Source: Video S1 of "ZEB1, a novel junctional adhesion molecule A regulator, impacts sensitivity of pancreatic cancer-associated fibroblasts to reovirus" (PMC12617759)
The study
Reovirus is tested as a tumour-killing virus, and it enters cells through the receptor JAM-A. The authors ask what controls JAM-A on pancreatic fibroblasts. They make clonal knockouts (KO) of the transcription factor ZEB1 and compare them with wild type (WT) during infection.

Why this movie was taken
To follow activation of the apoptotic pathway over time. All panels show cells in 96-well plates infected with reovirus strain R124 at MOI 10. Grey is phase contrast; green is the CellEvent caspase-3/7 reagent, which reports caspase 3/7 activation. Layout is 3 x 3. Rows: RLT-PSC (human pancreatic stellate line), hPS1 (human pancreatic stellate line), KPC3-CAF1 (mouse pancreatic cancer-associated fibroblasts). Columns: WT, then two ZEB1 KO clones (2D1 and 2F1; 2E9 and 2D12; 1D3 and 2B12). Images were taken every 30 min; stated durations are 36, 48 and 24 h for the three rows, top to bottom. Each panel has its own clock. Scale bar 200 µm.

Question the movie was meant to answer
Does the caspase 3/7 signal during reovirus infection differ between WT and ZEB1 KO cells, and if so when and in which lines?

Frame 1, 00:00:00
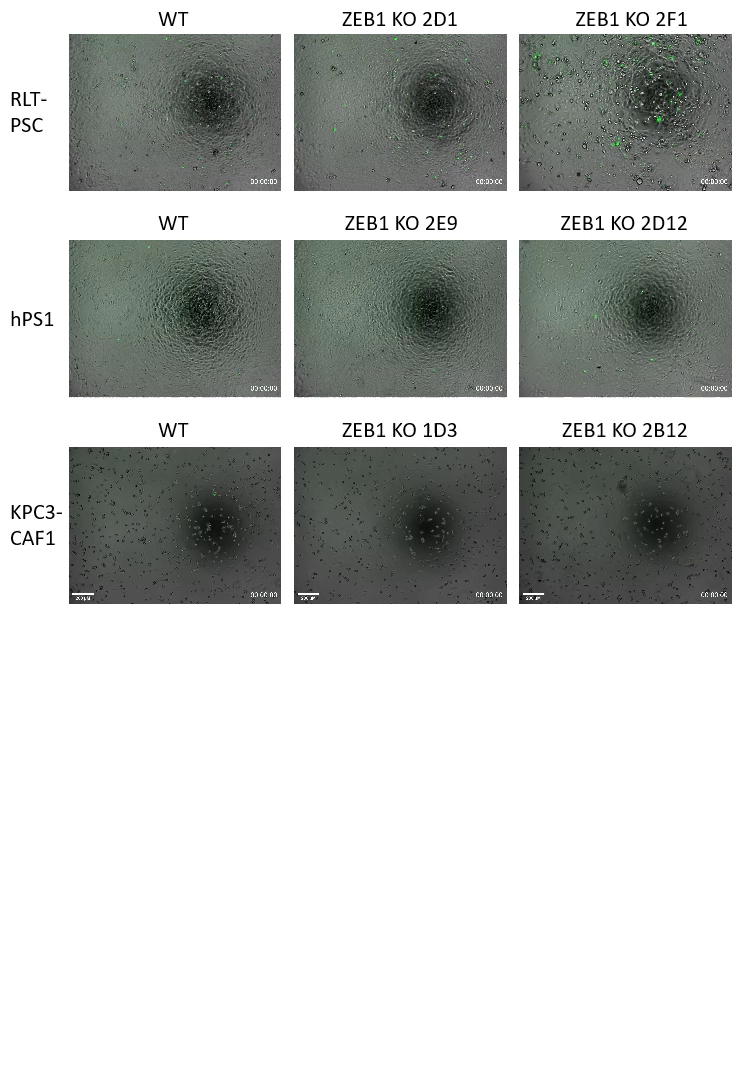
These pancreatic stellate cells and cancer-associated fibroblasts are stromal cells challenged with reovirus R124. From other work, reovirus attaches through JAM-A, is taken up by endocytosis and uncoated by proteases, then releases transcribing cores into the cytoplasm. Infection can engage death-receptor and mitochondrial pathways that converge on caspases 3 and 7. These cleave CellEvent's DEVD peptide, freeing a dye that fluoresces on binding DNA, so signal marks cells executing apoptosis, not infection itself. ZEB1 represses epithelial junction genes in other cells; if it also restrains JAM-A here, its loss could admit more virus and hasten death. That is the hypothesis, and MOI 10 should expose most cells to virus early.

At time zero most cells look intact. Human hPS1 cells form dense, continuous layers with only a few caspase-positive cells, slightly more in 2D12. RLT-PSC WT and 2D1 are also dense, with scattered positives. Clone 2F1 differs already: many rounded, detached-looking cells and bright caspase-positive clusters. If the clock starts near virus addition, this is probably too early for replication-driven apoptosis, suggesting poor attachment, handling stress or clone fragility, so later signal must be judged against that baseline. The KPC3-CAF1 cells are sparse, separate and almost caspase-negative in all three genotypes.

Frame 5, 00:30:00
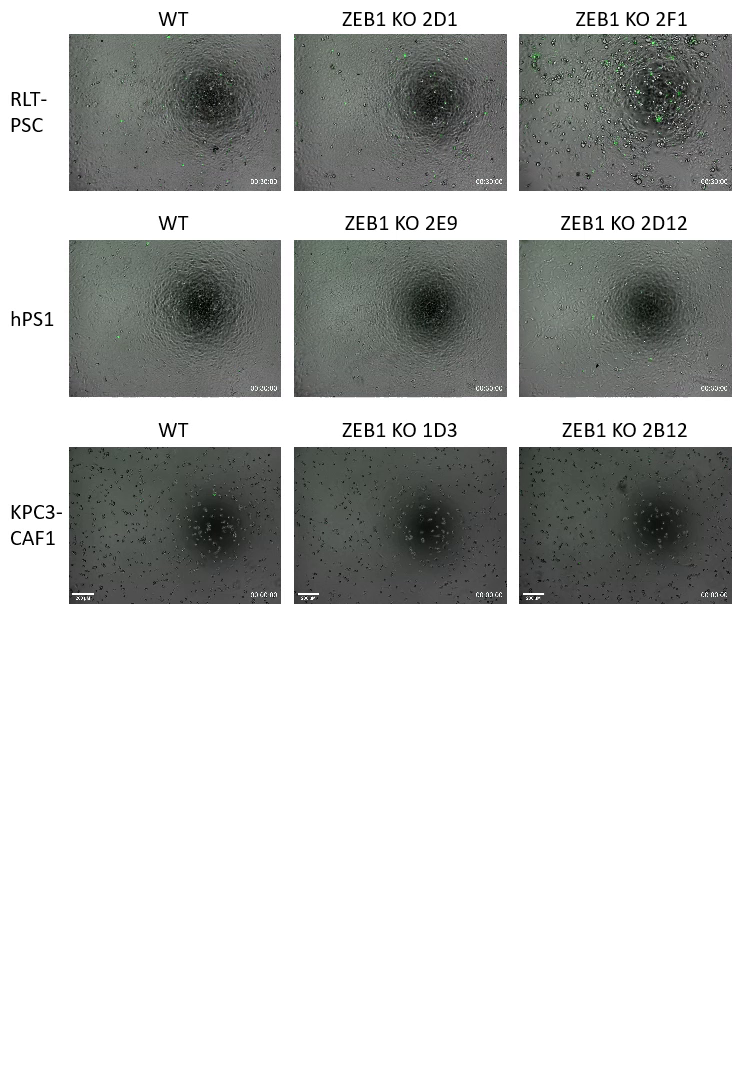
No infection-driven wave of caspase activation has begun. The human hPS1 and RLT-PSC WT and 2D1 layers stay continuous, with no new rounding and, if anything, fewer caspase-positive specks than at the start. Apoptotic execution rarely reverses within 30 minutes, and cleaved dye stays bound to DNA, so the lost specks are probably loosely attached dead cells or fragments drifting or leaving focus. The slight excess in hPS1 2D12 has largely gone too, so it should not be read as a genotype difference.

Clone 2F1 keeps its rounded cells and bright caspase-positive clusters without a clear surge, which fits pre-existing damage better than a response to virus. From other work, reovirus at this stage is typically still entering and uncoating, though this movie does not show virus.

The KPC3-CAF1 cells look unchanged, but their clock seems not to have advanced, so they offer no evidence yet.

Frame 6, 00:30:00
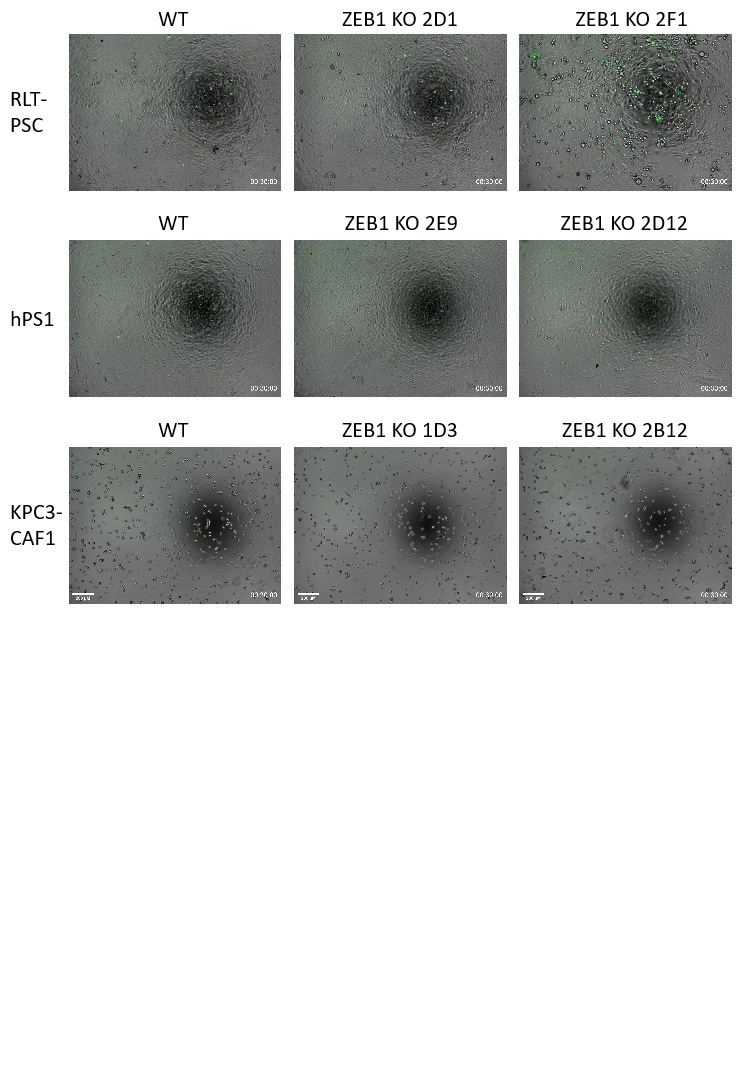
Only the mouse KPC3-CAF1 fibroblasts have moved forward in time here, reaching their own 30 minutes, and they show no apoptotic response in WT or either ZEB1 knockout. The cells stay compact, rounded and separate, with no caspase-positive cells and no obvious blebbing or loss. Such rounded cells have probably not yet flattened fully after seeding or handling, so their shape alone should not be read as early damage. The field is brighter overall, but this affects background and cells alike in all three wells, so it reflects illumination rather than physiology.

This silence fits the early phase of infection, when virus would probably still be entering and uncoating. It also gives the mouse line a caspase-negative baseline in all genotypes: unlike RLT-PSC clone 2F1, neither knockout starts with excess death, so a later difference would be easier to link to infection. Cell number is not perfectly matched, since the WT well holds roughly a quarter to a third more cells. None of this yet tells us whether ZEB1 loss changes virus uptake.

The human stellate panels remain at their previous time point, so their unchanged state adds no new evidence.

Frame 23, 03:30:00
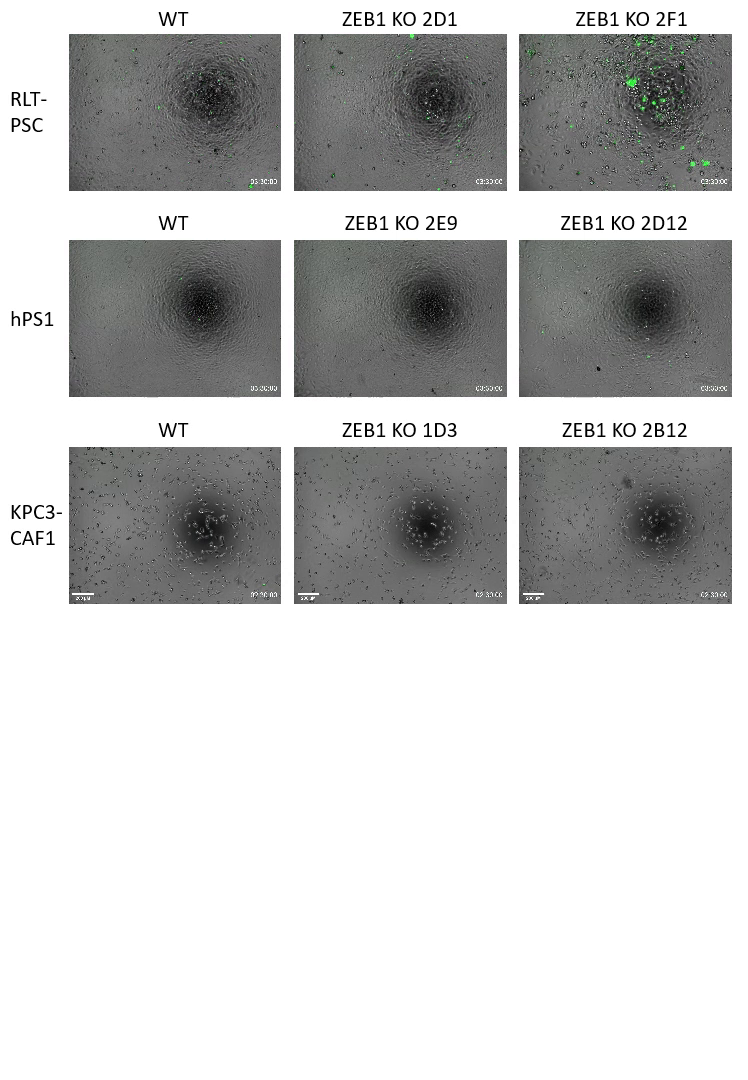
Caspase 3/7 activity builds up in RLT-PSC clone 2F1 alone. Its signal has about tripled since 30 minutes and its positive spots have doubled in number, while some clumps have also grown larger. A few of these change place between time points, so they are probably loose aggregates of dying or dead cells above the layer, and settling debris could account for part of the rise. The growing number of spots suggests that some cells are also newly entering apoptosis. A layer of attached, caspase-negative cells remains beneath, so 2F1 is not dying uniformly.

RLT-PSC WT and 2D1, and all three hPS1 layers, stay continuous with a small and nearly constant number of positives. Because 2D1 also lacks ZEB1 but resembles WT, the 2F1 signal cannot be assigned to ZEB1 loss alone.

The mouse KPC3-CAF1 cells, at 2 h 30 min on their own clock, are flattening and sending out extensions in all three wells, so they look like healthy adhering fibroblasts, essentially caspase-negative. Reovirus could be uncoating or starting transcription by now, but infection has neither stopped this spreading nor triggered a convincing death wave.

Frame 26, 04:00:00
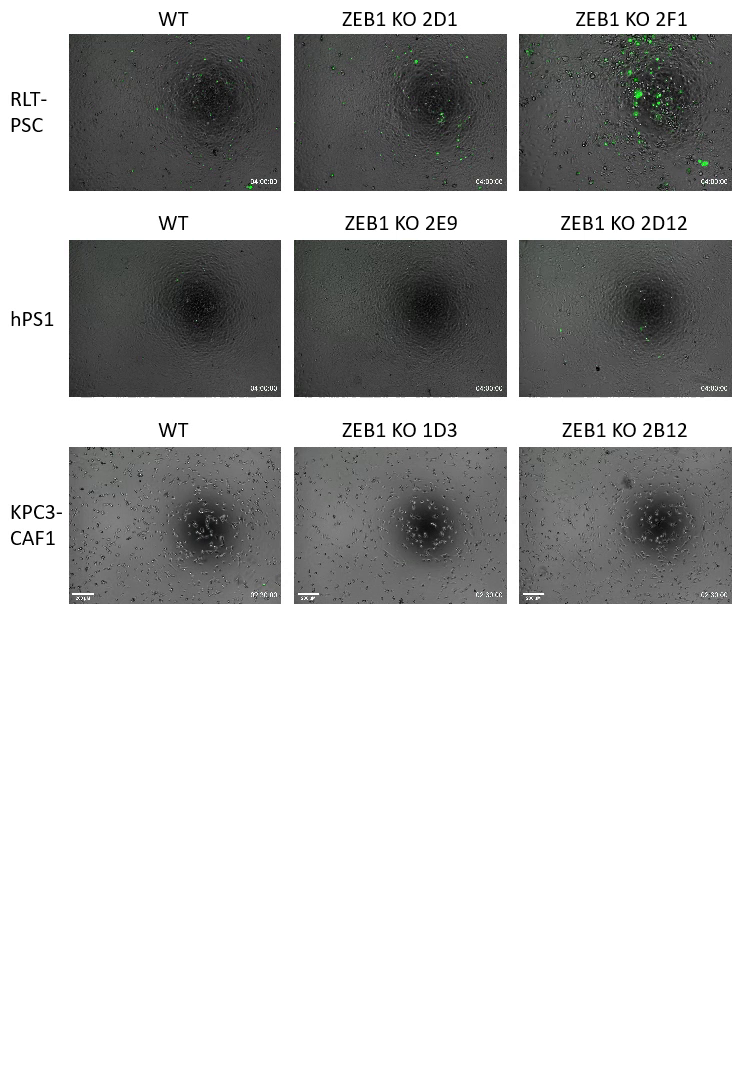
Caspase 3/7-positive cells roughly double in RLT-PSC WT and 2D1 within this half hour, a small step shared by both genotypes rather than a start to genotype-dependent death. The phase image of all the human wells darkened together in this interval, which makes weak signal easier to see, but the hPS1 wells darkened too without gaining a similar number of positives, so darkening alone does not explain the step. New apoptosis in a few cells is possible, as is a disturbance of the wells that brought loose dead cells into view. In 2D1 a small group appears beside the well centre, yet both layers stay continuous.

In 2F1, the dead-cell aggregates regroup, with more signal over the middle and upper part of the well but little change in total, which fits movement better than new caspase activation. hPS1 WT and 2E9 stay almost silent, and 2D12 shows only a few positives, too few to call a genotype effect. The KPC3-CAF1 clock remains at 2 h 30 min, so those cells add no new evidence.

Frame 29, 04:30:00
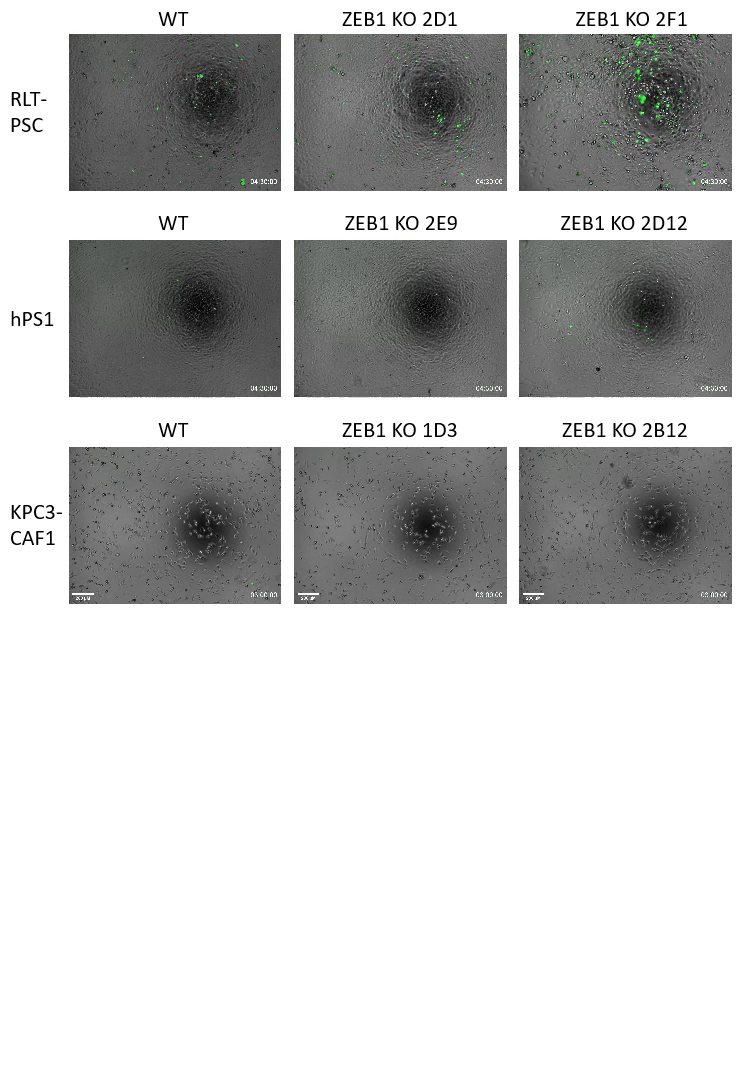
Apoptosis in the human layers stays at the level of single cells, and still no line shows a spreading, virus-driven wave. RLT-PSC 2D1 keeps its small group of caspase-positive cells beside the well centre in nearly the same arrangement, even though the phase background has brightened again. These are therefore probably dying cells still attached to the layer, not positives revealed only by the earlier darkening. WT has a few brighter positives, one near the centre and a small group at the lower edge, but the layer around them is intact.

In 2F1, a large positive clump near the edge disappears within 30 minutes and the central clumps rearrange. Because cleaved dye stays on DNA, this is better explained by loose dead cells drifting than by caspases switching off, so clump brightness is a poor measure of new death here.

hPS1 2D12 retains its few positives, while WT and 2E9 remain nearly silent. The KPC3-CAF1 cells, now at 3 h, stay sparse and caspase-negative in all genotypes.

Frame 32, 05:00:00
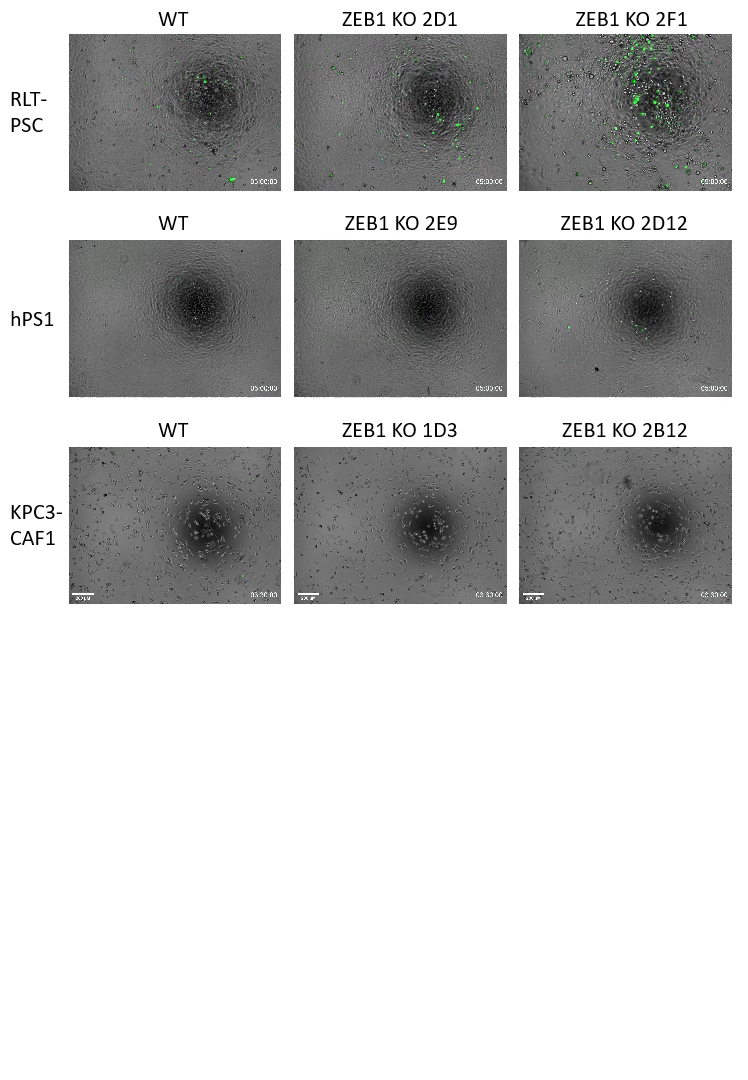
Five hours in, caspase 3/7 activation in the human lines is still confined to scattered cells, with no spreading death front. In RLT-PSC WT, the small positive group at the lower edge has shifted sideways while staying bright, so it is probably a loose aggregate of dead cells rather than a focus of apoptosis in the layer. The 2D1 group beside the well centre roughly holds its place again, as expected if those dying cells are still attached, and the layer around it stays intact. Clone 2F1's large clumps have broken into smaller, dispersed ones, which fits drifting debris better than a surge of new activation.

hPS1 2D12 keeps a few central positives but loses an outlying one, while WT and 2E9 remain nearly silent. Among the KPC3-CAF1 cells, now at 3 h 30 min, one faint possible positive appears in WT, too little to mark an onset. If virus is replicating by now, it has not yet triggered widespread apoptosis in any line.

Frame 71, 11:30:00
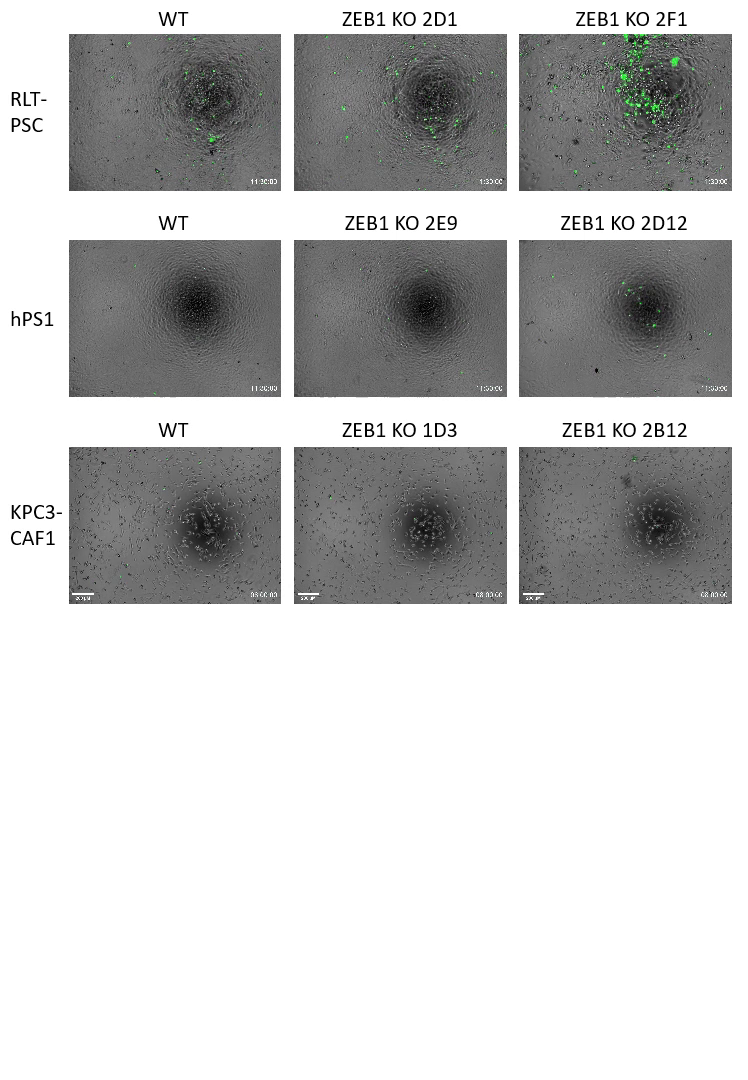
Apoptosis is accumulating slowly in the human stellate layers, cell by cell and without a synchronous wave. Scattered caspase 3/7-positive cells have become more numerous in both RLT-PSC WT and 2D1, while the layers stay continuous, so ZEB1 loss alone does not set the pace here. Early virus-driven death is possible, but so is ordinary turnover, and there is no uninfected control. The bright WT cluster just below the centre has stayed in about the same place for several hours, probably as a trapped dead-cell aggregate.

In 2F1, the signal has about doubled since 5 h and gathers into larger central clumps. New death probably contributes, but shifting debris still inflates it.

Among hPS1 cells, 2D12 gains a small group of central positives from about 8 h 30 min, while WT and 2E9 stay nearly silent. The 2D12 excess I first dismissed has thus returned, but without 2E9 sharing it, it looks clone-specific.

The KPC3-CAF1 cells, at 8 h, have flattened further and cover more of the well in all genotypes. A few isolated positives appear in WT as well as in the knockouts, so there is no genotype difference yet, and cells of all three genotypes still behave as attached, spreading fibroblasts.

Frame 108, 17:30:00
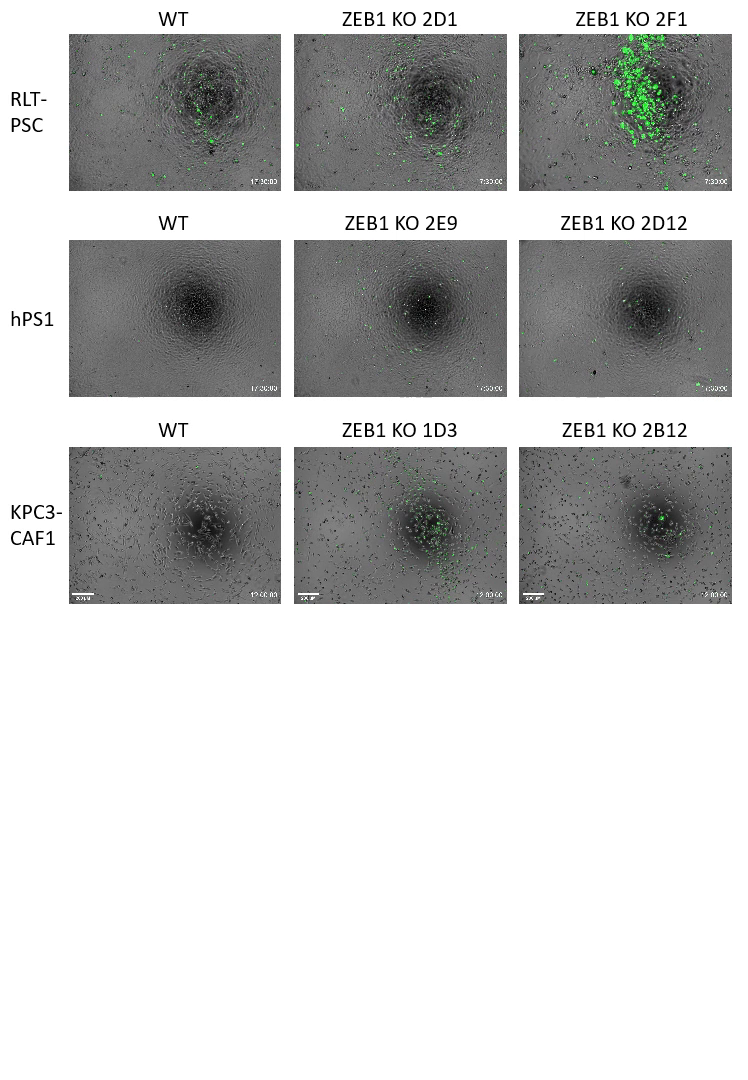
The mouse KPC3-CAF1 fibroblasts now separate by genotype, as apoptosis begins in both ZEB1 knockouts but not in WT. In the knockouts, the spreading of the first hours stops and reverses, and by 12 h many cells have rounded up, whereas WT cells go on flattening and covering more of the well. Caspase 3/7-positive cells multiply in 1D3 from about 10 h and in 2B12 roughly an hour later, including a bright central cluster, while WT keeps the same few isolated positives. Most rounded cells remain unlabelled, so rounding probably precedes detectable caspase activity. This delay fits death following virus uncoating and gene expression, and greater JAM-A-dependent entry could explain the genotype difference, but neither is visible here.

In hPS1, 2D12's central group disperses, but scattered positives build up from about 14 h 30 min in 2E9 and also appear in 2D12, while WT stays nearly silent. That weakens my clone-specific reading, although both layers remain intact.

RLT-PSC WT and 2D1 still accumulate positives similarly. Clone 2F1's signal expands into a dense band, making new death likelier, though collecting debris still contributes.

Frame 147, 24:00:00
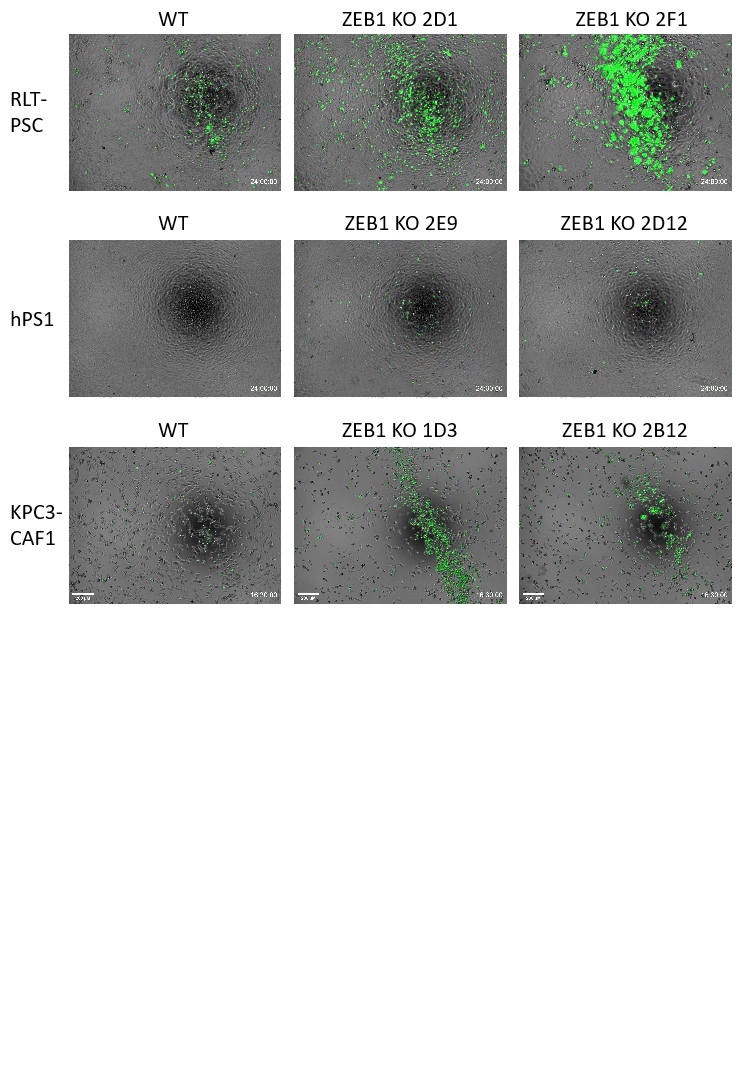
Loss of ZEB1 now goes with more apoptosis in RLT-PSC as well as in the mouse fibroblasts. Caspase 3/7-positive cells multiply in 2D1 from about 19 to 20 h, and by 24 h they cover nearly four times as much of the field as in WT, which gains them more slowly, so my earlier view that these two keep pace no longer holds. Clone 2F1's band thickens and new positives appear beyond it, making ongoing death likely on top of its poor start.

In KPC3-CAF1, now at 16 h 30 min, 1D3 keeps accumulating positives and 2B12 follows one to two hours behind, while WT only begins to gain them from about 13 h 30 min. The knockout cells also keep shrinking onto themselves as WT cells stay spread. Many rounded knockout cells outside the bands remain unlabelled. Because 1D3, 2B12 and 2F1 form similarly oriented bands, cell drift or uneven reporter detection probably shapes the pattern, so positives may undercount death.

The hPS1 knockouts hold modest central positives over intact layers, and WT stays nearly silent. Greater viral entry through JAM-A could explain these differences, but so could greater sensitivity to apoptosis after entry.

